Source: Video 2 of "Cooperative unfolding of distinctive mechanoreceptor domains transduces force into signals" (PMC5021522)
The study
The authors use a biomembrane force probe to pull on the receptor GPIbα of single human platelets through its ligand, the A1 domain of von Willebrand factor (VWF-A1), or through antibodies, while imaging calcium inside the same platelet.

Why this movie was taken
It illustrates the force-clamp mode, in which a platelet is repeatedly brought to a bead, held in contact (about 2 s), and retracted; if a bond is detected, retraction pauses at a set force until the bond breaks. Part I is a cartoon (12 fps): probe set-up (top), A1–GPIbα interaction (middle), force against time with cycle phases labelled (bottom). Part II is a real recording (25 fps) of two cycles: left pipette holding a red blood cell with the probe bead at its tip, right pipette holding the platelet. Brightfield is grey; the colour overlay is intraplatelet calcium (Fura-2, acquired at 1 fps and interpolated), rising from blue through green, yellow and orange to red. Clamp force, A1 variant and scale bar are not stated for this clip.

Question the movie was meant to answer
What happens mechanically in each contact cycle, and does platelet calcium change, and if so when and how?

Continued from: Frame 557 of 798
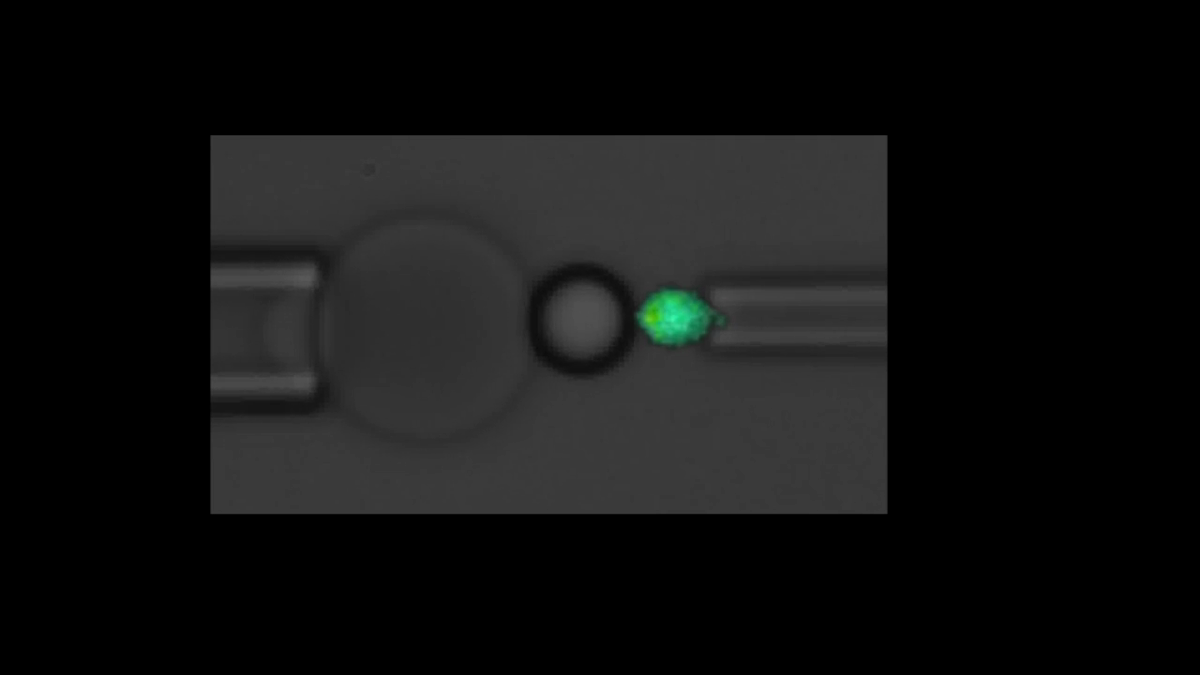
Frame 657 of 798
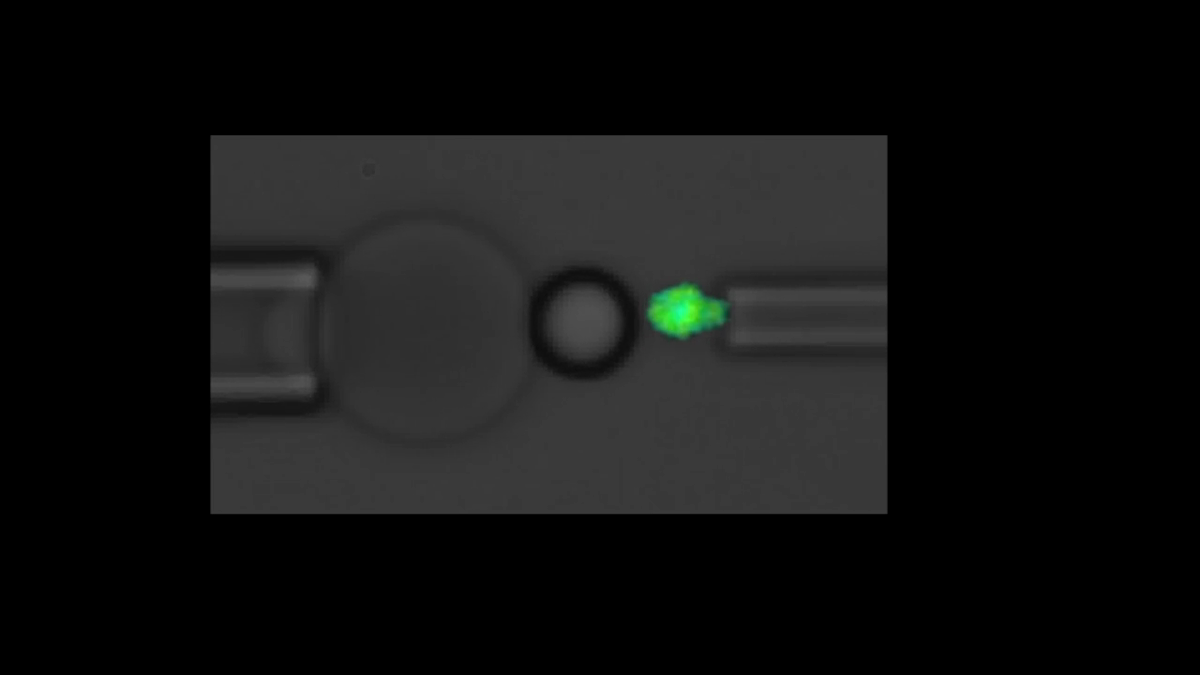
The platelet is now bonded to the A1 bead and pulling on it, and its calcium begins to rise through the whole cell. GPIbα is pressed on the bead for about 1.1 s of playback, and as the pipette withdraws the bead is drawn past its rest position toward the platelet. It moves by about 2% of its own diameter, settles near 1% and stays there for the remaining 3 s. The first withdrawal produced no such shift, so this is very probably the clamp phase: a bond, presumably A1–GPIbα, under a steady pull. Its force and the number of bonds are not reported. The platelet is stretched too, with its front held roughly 40% farther from the pipette tip than when it hung free. The narrow gap in the calcium overlay is no wider than during the first pressed contact, so it does not mean detachment.

The Fura-2 ratio stays flat for the first second of the pull, edges up, and rises clearly after about 3 s. The first contact was about as long and gave no such rise, which favours sustained pulling over compression, though earlier loading and sampling delay leave this open. Loaded GPIbα probably drives IP3 production and store release. Calcium could spread through so small a cell within one sampling interval, so its origin cannot be located. The bead-facing patch faded first, so it was probably noise or a transient.

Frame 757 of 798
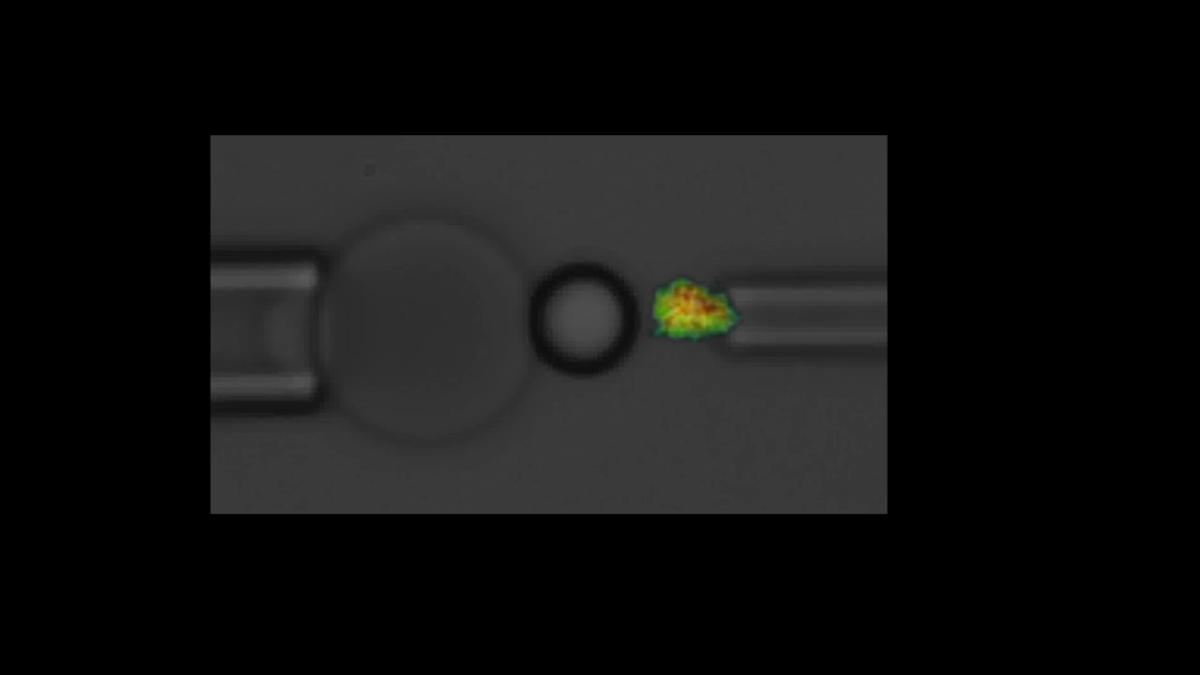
The platelet fires a large, cell-wide calcium spike while still pulling on the A1 bead, and has already begun to clear it. The bead stays displaced toward the platelet, with no recoil, as the Fura-2 signal steps up moderately about 4 s after the pull began and then jumps close to the top of the scale at about 5 s. The spike therefore starts during sustained loading, probably of GPIbα, and not after rupture or at a new contact. The small rise I noted before was only a prelude.

The signal peaks about a second after the jump and falls partway within another half second, with a slight rebound before the interval ends. From just before the peak the brightfield images repeat earlier ones while the calcium image goes on changing. Bead position can no longer be paired with calcium there, so it is unknown whether the bond broke as calcium fell.

This quiet period, steep spike and rapid decay support the α-type reading. Release through IP3 receptors, probably with some membrane entry, is likely, but samples a second apart cannot show whether it was regenerative; the fall would follow channel closure and pumping by SERCA and PMCA. A bead-facing patch leads briefly, but ratio noise prevents locating the source.

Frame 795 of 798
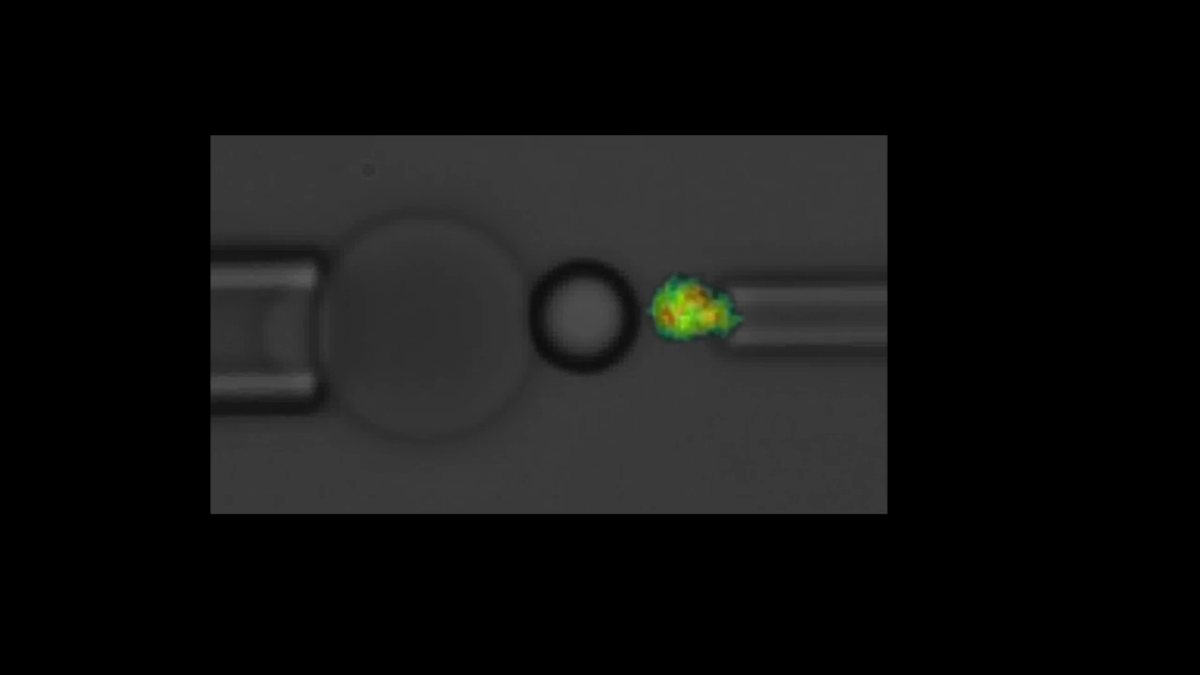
The platelet is still clearing its calcium spike, but more slowly. The Fura-2 signal dips modestly across the cell, mainly in one step midway, and ends above its starting level with a few high patches. Pumping by SERCA and PMCA probably now outpaces release and entry only slightly; continued store-operated entry could slow recovery, but the clip ends too soon to tell.

The overlay holds and then steps, consistent with one-second sampling. The ragged outline changes with the same step, so it is not evidence of filopodia.

Most of the brightfield here is repeated from before the peak, so the steady bead says nothing about the bond during the decline. The last few images appear to be new and still show the bead drawn toward the platelet, but they follow the repeat and cannot be timed against calcium. No rupture is shown. Overall, the first touch left no detectable bond and no large calcium change; the second was followed by a sustained pull, and the spike began several seconds into it. That fits a response to prolonged force on GPIbα, but one selected cell without a force trace cannot prove that force caused it.

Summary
In flow, GPIbα catches VWF-A1 and drag loads the bond; here a pipette supplies the pull and a red cell acts as the spring. In the authors' model (frames 97–365), the platelet approaches, is pressed on the bead at about −14 pN from roughly 0.9 to 2.9 s on the plotted axis, then withdraws. A1 stays bound, and GPIbα carries about 25 pN until 4.55 s. Force then drops to zero in one step, and the platelet is drawn away.

In the real recording, the platelet starts with low-to-middle Fura-2 signal (frame 455). Its first touch, about 1.1 s of playback, pushes the bead aside and ends with the bead simply returning to rest, so no bond is detected. After a second, similar touch the bead is drawn toward the platelet by about 2% of its diameter, then settles near 1% and stays there: very probably a bond under a steady pull. Calcium edges up after a second of pulling, rises clearly by frame 657, and jumps near the top of the scale about 5 s into the pull, with the bead still displaced. It peaks a second later, falls partway by frame 757, and is still above its starting level at frame 795. Store release probably contributes to the rise, and pumping to the fall.

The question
The movie answers this largely. The cartoon gives the full cycle: compression during contact (213), steady pull (301), single-step rupture (317) and separation (365). The real clip shows one cycle without a detected bond (455–557) and one with a sustained pull (from about 577).

Calcium clearly changes. It stays near baseline through the first cycle and second contact, rises modestly during the pull (657), then spikes while the pull continues and partly decays (757–795). This delay and high spike fit the card's "α-type" label, and the timing favours sustained pulling over compression, a new contact or rupture as the setting for the spike.

The cause is not proved. There is no force trace, and bond number is unknown. The real bond is never seen to break: brightfield from about frame 725 mostly repeats earlier images under a changing calcium overlay, so mechanics and calcium cannot be paired after the spike begins. One selected platelet, sampled once per second, gives one comparison between cycles.

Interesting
1. Calcium rises in stages during one pull: almost flat for a second, modest by about 3 s, then a spike at about 5 s. GPIbα signalling might build toward a threshold for store release while loaded. Confidence is low, because one-second sampling shapes the curve. Faster calcium imaging with force traces, varying pull duration and blocking IP3 receptors, would test it.

2. Calcium falls quickly at first, rebounds slightly, then falls slowly, and stays raised at frame 795. Continued entry could be offsetting SERCA and PMCA. The incomplete recovery is clear; its cause is a guess. Longer recordings with external calcium removed or store-operated entry blocked would separate entry from slow pumping.

3. As calcium starts to fall, the calcium image shifts slightly toward the pipette. The stretched platelet might have sprung back because the bond broke, so rupture and decay could coincide. Confidence is low: the overlay's edge varies between samples, and the brightfield there is repeated. Unrepeated brightfield with a synchronised force trace would settle it.

